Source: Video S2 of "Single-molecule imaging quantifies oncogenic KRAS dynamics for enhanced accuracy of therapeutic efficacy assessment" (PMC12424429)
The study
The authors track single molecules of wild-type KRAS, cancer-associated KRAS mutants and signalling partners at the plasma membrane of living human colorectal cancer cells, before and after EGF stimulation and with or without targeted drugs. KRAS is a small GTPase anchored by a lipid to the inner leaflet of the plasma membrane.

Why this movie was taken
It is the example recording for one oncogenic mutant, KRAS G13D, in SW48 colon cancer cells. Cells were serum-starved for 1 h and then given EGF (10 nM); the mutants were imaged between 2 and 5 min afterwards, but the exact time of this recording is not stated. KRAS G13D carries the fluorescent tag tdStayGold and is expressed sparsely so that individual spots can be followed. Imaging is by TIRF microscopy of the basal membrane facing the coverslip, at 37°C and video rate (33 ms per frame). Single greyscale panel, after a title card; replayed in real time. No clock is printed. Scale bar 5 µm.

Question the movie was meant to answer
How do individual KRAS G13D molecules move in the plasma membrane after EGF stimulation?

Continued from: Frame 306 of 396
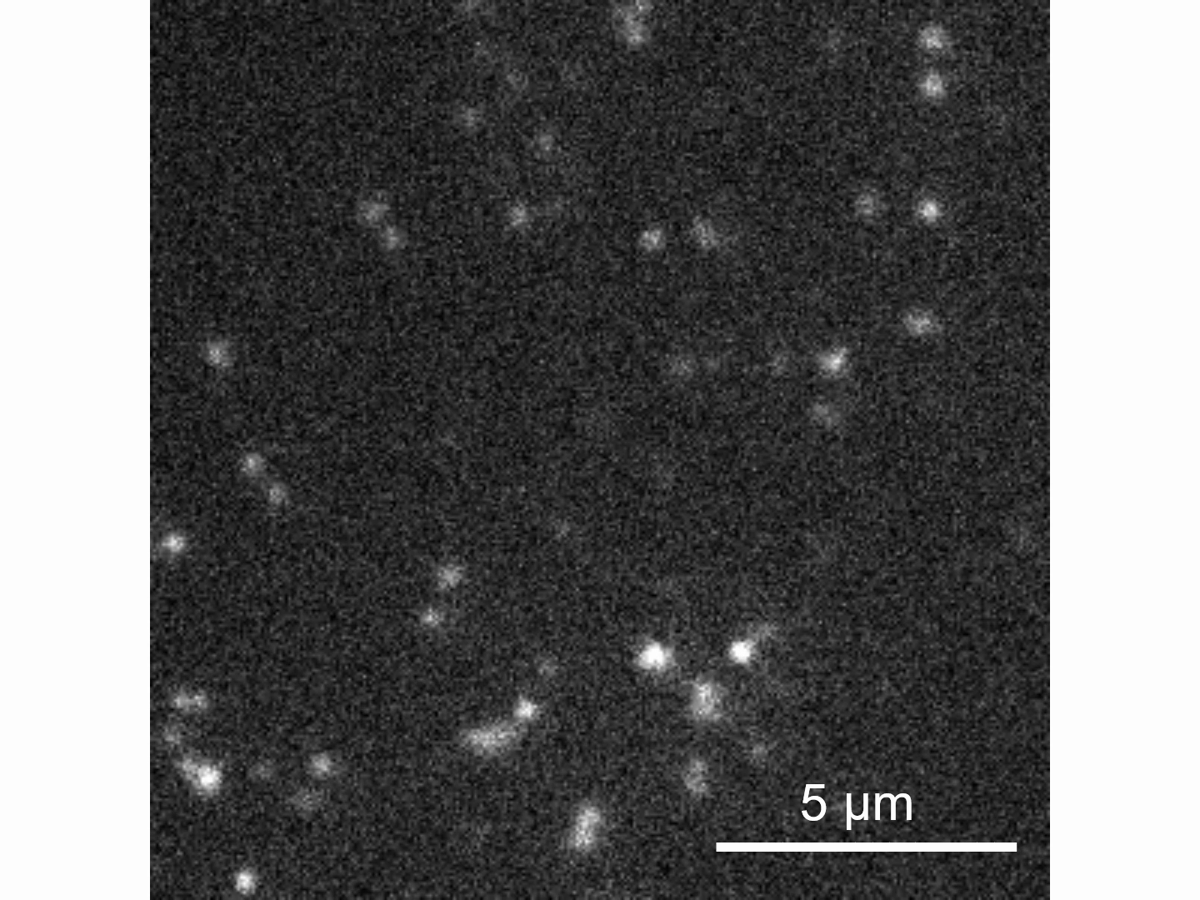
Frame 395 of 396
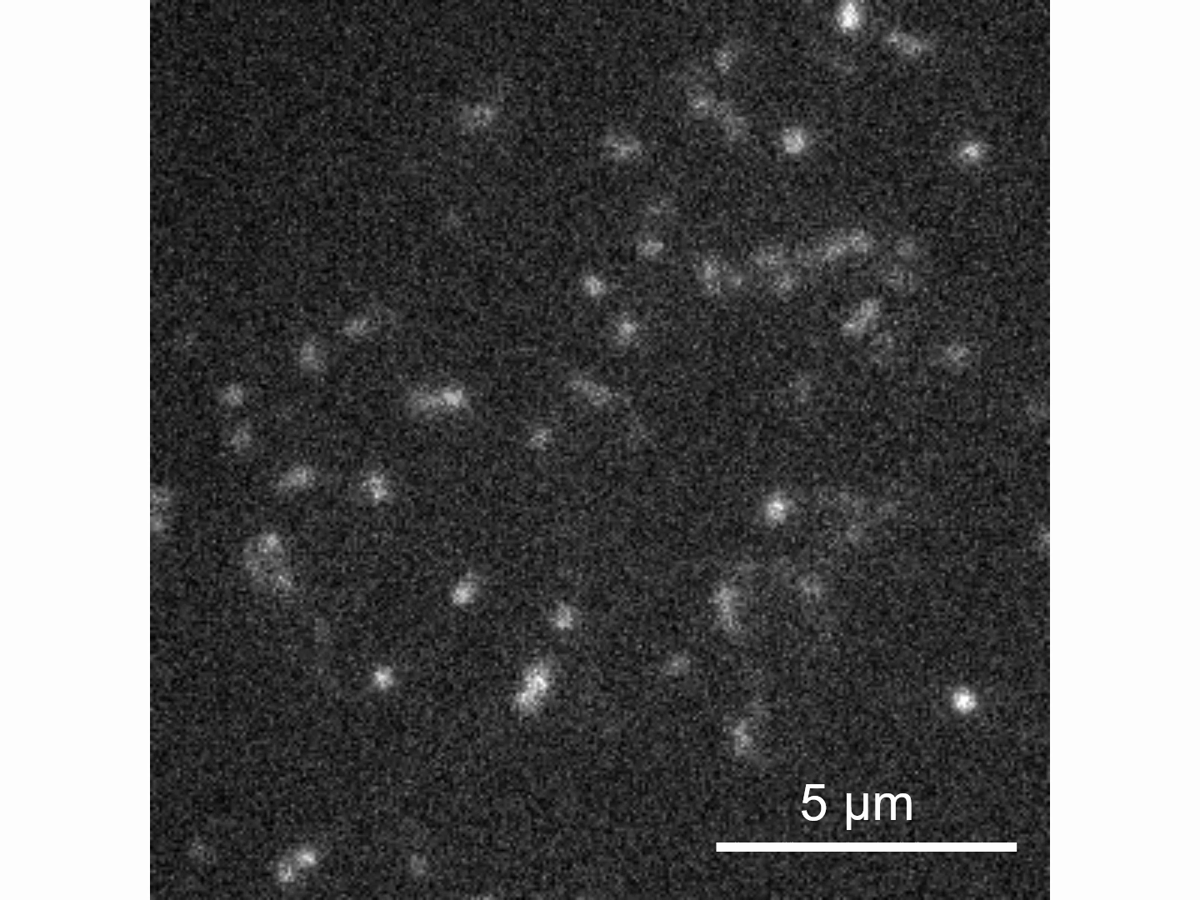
KRAS G13D ends the recording as it began, mostly diffusing along the inner membrane with stops, but this interval also holds the longest arrest. The hold above the centre that began just before the previous view keeps its place within about 0.2 µm to the end, about 3.2 s, apart from a dim spell of roughly 0.3 s when the tag may have blinked or one molecule replaced another. The hold near the left edge lasts about 1.9 s, then moves off or goes dark, and one toward the upper right lasts about 1.1 s. Long-lived complexes or small membrane compartments could do this; for the longest, tag stuck to the glass cannot be excluded.

A bright molecule at the lower right reached its site less than 0.3 s ago and has stayed within about 0.2 µm since, probably a new stop.

The faint hold near the centre ended about 1.2 s after the previous view. Bright molecules now visit the area just left of centre, so its earlier emptiness was probably chance. The upper-left corner stays empty.

The visible count recovers to about 42 but remains below the roughly 55 at the start, and spots are slightly dimmer, so gradual bleaching or loss is likely. Movement alone cannot identify the binding partners or EGF's contribution.

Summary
KRAS G13D diffuses along the inner leaflet on its lipid anchor and is expected to pause when effectors, nanoclusters or membrane compartments hold it. G13D exchanges nucleotide unusually fast (PMC4773362) and is expected to be largely GTP-loaded, so many molecules could be competent to bind RAF, though this movie does not report nucleotide state. After a title card of about 3 s, roughly 10 s of recording shows about 35–55 spots at a time. Most reshuffle within 0.2 s from start to finish. A minority stop. One brief arrest lasted about 0.4 s (from about 1.2 s in) and another near the centre about 0.7 s (from about 2.1 s); both molecules were seen moving away. One toward the lower left lasted about 0.9 s (6–7 s). Longer holds lasted about 1.9 to 2.4 s, and one above the centre about 3.2 s with a short dim spell, still present at the end. The mixture persisted throughout, but the visible number fell by about a quarter to a third with a partial recovery at the end, consistent with gradual bleaching or loss.

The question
The movie answers the question well for one cell. Molecules that can be followed fall into a mobile majority, with an effective diffusion coefficient of about 0.6 µm²/s, and roughly a fifth to a quarter that are nearly immobile (0.01 µm²/s or less). The fastest molecules blur and are undercounted, and some molecules may be intermediate. Frames 92–120 show the reshuffling and the held minority, 120–142 a brief arrest with its release, 142–175 longer holds, and 306–395 the longest hold. This resembles published tracking of KRAS G12D, another active mutant, which found fast, intermediate and immobile states tied to small membrane domains (PMC7060040). In the companion wild-type recording after EGF, the same measurement gives faster mobile molecules (about 0.85 µm²/s) and fewer held (about an eighth), in the direction expected if G13D is trapped more; with one recording each and twice the spot density here, that is only suggestive. Without a pre-EGF or drug-treated recording, the movie cannot show what EGF changed, or what holds the molecules.

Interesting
1. Holds can loosen before they end. The site right of centre kept a spot firmly for about 2.4 s, more loosely until about 3.9 s, and was then visited little more than its surroundings. Weak confinement around a binding site could explain this, as in the nested domains proposed for KRAS G12D (PMC7060040). Confidence is moderate for the loosening, low for the cause. Image EGFR, SOS1, clathrin or RAF in a second channel.

2. Arrests range from a few tenths of a second to about 3 s. I am confident that stops and releases occur, because arrival and departure are visible in two cases, but not of their cause; short stops can also arise by chance in slow diffusion. Compare an effector-binding-defective G13D and an anchor-only tag, which also tests sticking to glass, and vary illumination to separate bleaching from release.

3. The upper-left region is almost never visited, yet one faint molecule moved about 1.5 µm into it along the left edge and came back, between about frames 128 and 145. This weakens the reading of a strict cell edge; a thin protrusion or membrane slightly raised from the glass could also explain it. Confidence is low. A general membrane dye with TIRF and interference reflection imaging would distinguish these.

